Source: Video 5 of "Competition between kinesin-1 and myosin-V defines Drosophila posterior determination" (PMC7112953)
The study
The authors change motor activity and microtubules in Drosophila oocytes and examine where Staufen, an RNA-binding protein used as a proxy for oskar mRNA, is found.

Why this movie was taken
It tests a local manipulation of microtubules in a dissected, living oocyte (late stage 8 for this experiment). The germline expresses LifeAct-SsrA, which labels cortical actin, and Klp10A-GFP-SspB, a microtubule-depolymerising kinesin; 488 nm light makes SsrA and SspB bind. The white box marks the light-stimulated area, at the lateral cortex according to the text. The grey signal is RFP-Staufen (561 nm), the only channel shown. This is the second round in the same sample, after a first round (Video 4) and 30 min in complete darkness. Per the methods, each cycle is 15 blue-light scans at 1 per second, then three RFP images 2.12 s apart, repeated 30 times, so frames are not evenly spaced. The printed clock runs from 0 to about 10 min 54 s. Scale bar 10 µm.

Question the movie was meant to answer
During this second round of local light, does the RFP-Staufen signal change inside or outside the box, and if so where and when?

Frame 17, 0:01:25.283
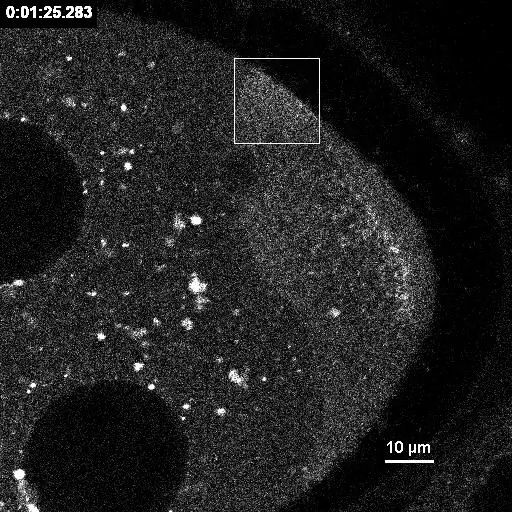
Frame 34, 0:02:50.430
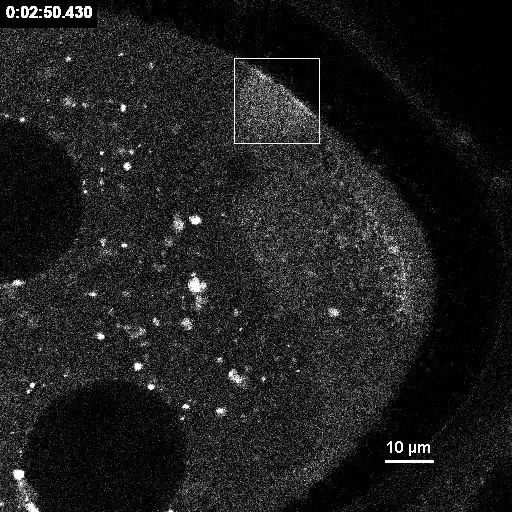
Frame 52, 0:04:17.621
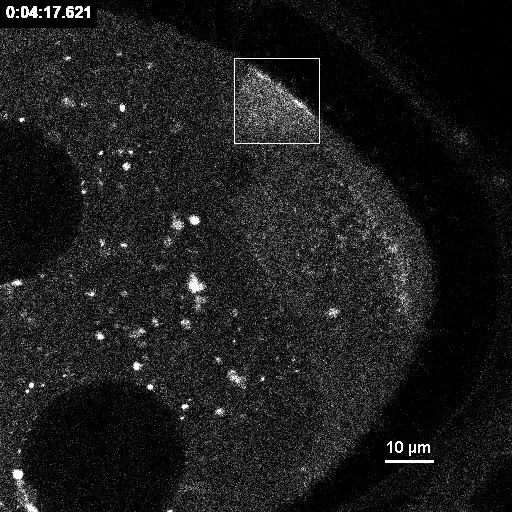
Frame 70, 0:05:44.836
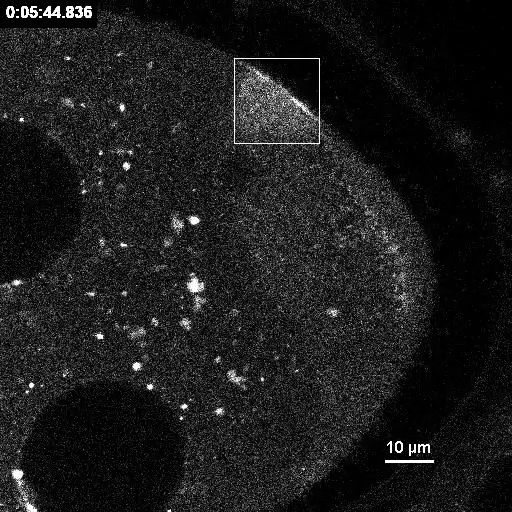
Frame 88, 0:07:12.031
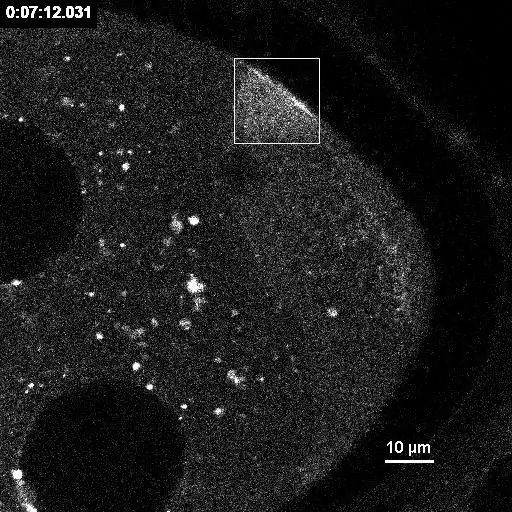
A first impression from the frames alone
The lit ooplasm brightens as a steep-edged block that follows the light, with no depleted zone around it. The frames show the whole boxed cytoplasm brightening while the ooplasm outside fades. The shape follows the lit area and not the membrane, and it persists for over ten minutes. Capture by cortical myosin-V predicts a membrane layer, and drawing in a slow local Staufen pool might leave a depleted surround; neither describes the haze. Inference: Staufen may be held on a cytoplasmic actin mesh decorated with LifeAct and Klp10A, since LifeAct is not restricted to the cortex, or released locally from microtubules into a brighter or less bleached state. Photoconverted GFP or blue-light-altered RFP could give the same block. The first would be new biology, an actin mesh in the ooplasm acting as a trap. The others would affect how the RFP readout is read.

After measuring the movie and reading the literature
Lit square glows red; source not settled
When a small square of a fly egg cell is lit with blue light, the whole square slowly turns brighter in the red channel, even deep inside the cell (one square in one cell), and neither the movies nor the published controls settle whether this is Staufen protein moving in or the green label of the added motor being turned red by the light.

The cause of the red block is not tested by any file here, and the best published control speaks against my leading reading. What is seen is secure: in 5 of 5 lit rounds, from two oocytes, the whole lit ooplasm brightens and not just its membrane. In Video 5 it goes from 63 to 91 while ooplasm outside falls from 66 to 38. A thin line at the edge grows on top. There is no depleted ring. The block begins within the first few cycles and ends slightly inside the drawn inner line.

In Video 6 one box has no cortex in it, and it still becomes a flat square about five times brighter. In that oocyte, 3 of 3 boxes gain with no balancing loss from the rest of the ooplasm, and 2 of 2 boxes left in the dark stay bright through later rounds, spreading slowly. This is hard for Staufen held by a reversible light-made trap, and easy for a fluorophore changed in place. Klp10A carries GFP, blue light can turn GFP red in fly tissue, and the no-Klp10A control has no GFP either.

Much speaks the other way. In the oocyte of Videos 4 and 5, ooplasm outside the box loses 0.84 and 0.89 of what the box gains, once nurse fade is used as reference; that is what real movement of Staufen would give, although nurse signal may be a poor reference because the anchored crescent also fades more. Colcemid-fed oocytes rise only to about 1.15, though the supplement shows their microtubules and not their Klp10A. The EMTB movie shows no block. Video 5 begins at baseline after 30 min of dark. Purified EGFP gave no red product with 488 nm alone. The rise seems to go on between blue pulses.

A simple trap can reach five-fold only with a fast pool and a far-field loss absent from Video 6, but supply from other depths could hide it. Video 1 shows that the tool binds filaments across the ooplasm, so a non-cortical effect is plausible.

I put light-made red signal at 42% and real gathering of Staufen at 38%: a narrow lead, not a verdict. The paper shows and plots the block (Fig 4C-E) without discussing it. Lighting Klp10A-GFP oocytes that lack RFP-Staufen would decide.

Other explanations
1. Real RFP-Staufen gathers in the lit ooplasm after local microtubule loss, held on cytoplasmic actin or freed (about 38%). FOR: colcemid and no-Klp10A controls; budget balance in Videos 4 and 5; Video 1 shows Klp10A-GFP on filaments across the ooplasm. AGAINST: no balancing loss in 3 of 3 Video 6 boxes; persistence after light (2 of 2). My 2D trap model gives only about 2x for D of 0.2 or less; D 1-3 reaches 4-5x or more only with a far-field fall to 0.3-0.5 that Video 6 lacks. Supply from above and below would weaken that loss, so this does not exclude it.
2. Blue light makes RFP-Staufen itself brighter (about 7%). AGAINST: no-Klp10A oocytes, same RFP and light, stay at about 0.9, N=27.
3. Klp10A binds Staufen directly (about 5%). AGAINST: colcemid control.
4. GFP bleed-through without conversion (about 5%): enrichment would come in seconds, not with tau of about 2 min; 561 nm hardly excites GFP.
5. Display, drift or repeats (about 3%): fixed outside levels, stable boxes, dark part of the box stays dark.

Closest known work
Nearest opened: PMC7112953 (source), which shows and plots the same block as Staufen accumulation. What is left as new is only the measurement that, in one oocyte, three boxes rise without balancing loss and two persist after light, and that the no-Klp10A control also lacks GFP.
PMC4575167 (opened): 450-500 nm light turns GCaMP and mCD8-GFP red in dissected fly brains; same kind of photochemistry, but lamp light and no oocyte.
PMC4493561 (opened): GFP turned red in fly cells, read with 561 nm, but by 405 nm light; 488 nm alone gave none.
PMC7405548 (opened): mechanism of EGFP redding under blue light; needs oxidant or reductant.
PMC6829896 (opened): EGFP redding, live imaging at 2-3 W/cm2.
PMC13692671 (searched inside only): oskar cortical exchange model; no optogenetic block found.
PMC2034408 (abstract only): cytoplasmic actin mesh in the oocyte.
My searches found no re-reading of this experiment.

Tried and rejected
Signal budget: I first argued that total red is not conserved; run on every movie, it holds for 3 of 3 boxes in Video 6 but fails for 2 of 2 rounds in the Video 4/5 oocyte, so I lowered the lead from 50% to 42%. Within-cycle timing: bleach-corrected 2.1 s dark steps gain 0.98 +/- 0.31 against 0.89 expected for a rise that simply continues after light; this is what continued trapping predicts and does not favour product made only during light; raw steps are about -0.3 to -1.2. Texture: haze structural CV 0.07-0.10 (0.15 in Video 6 box 1) against 0.17 in ooplasm and 0.31-0.32 in crescent and nurse positive controls, but it was as low before lighting, so no verdict. Apparent D of at most about 0.01 um2/s is rough: masked area, unknown gap between rounds. Nurse signal is an imperfect fade reference. Dose (9 uW nominal over 225 um2, at most about 60 J/cm2 per cycle before losses) is arithmetic only.

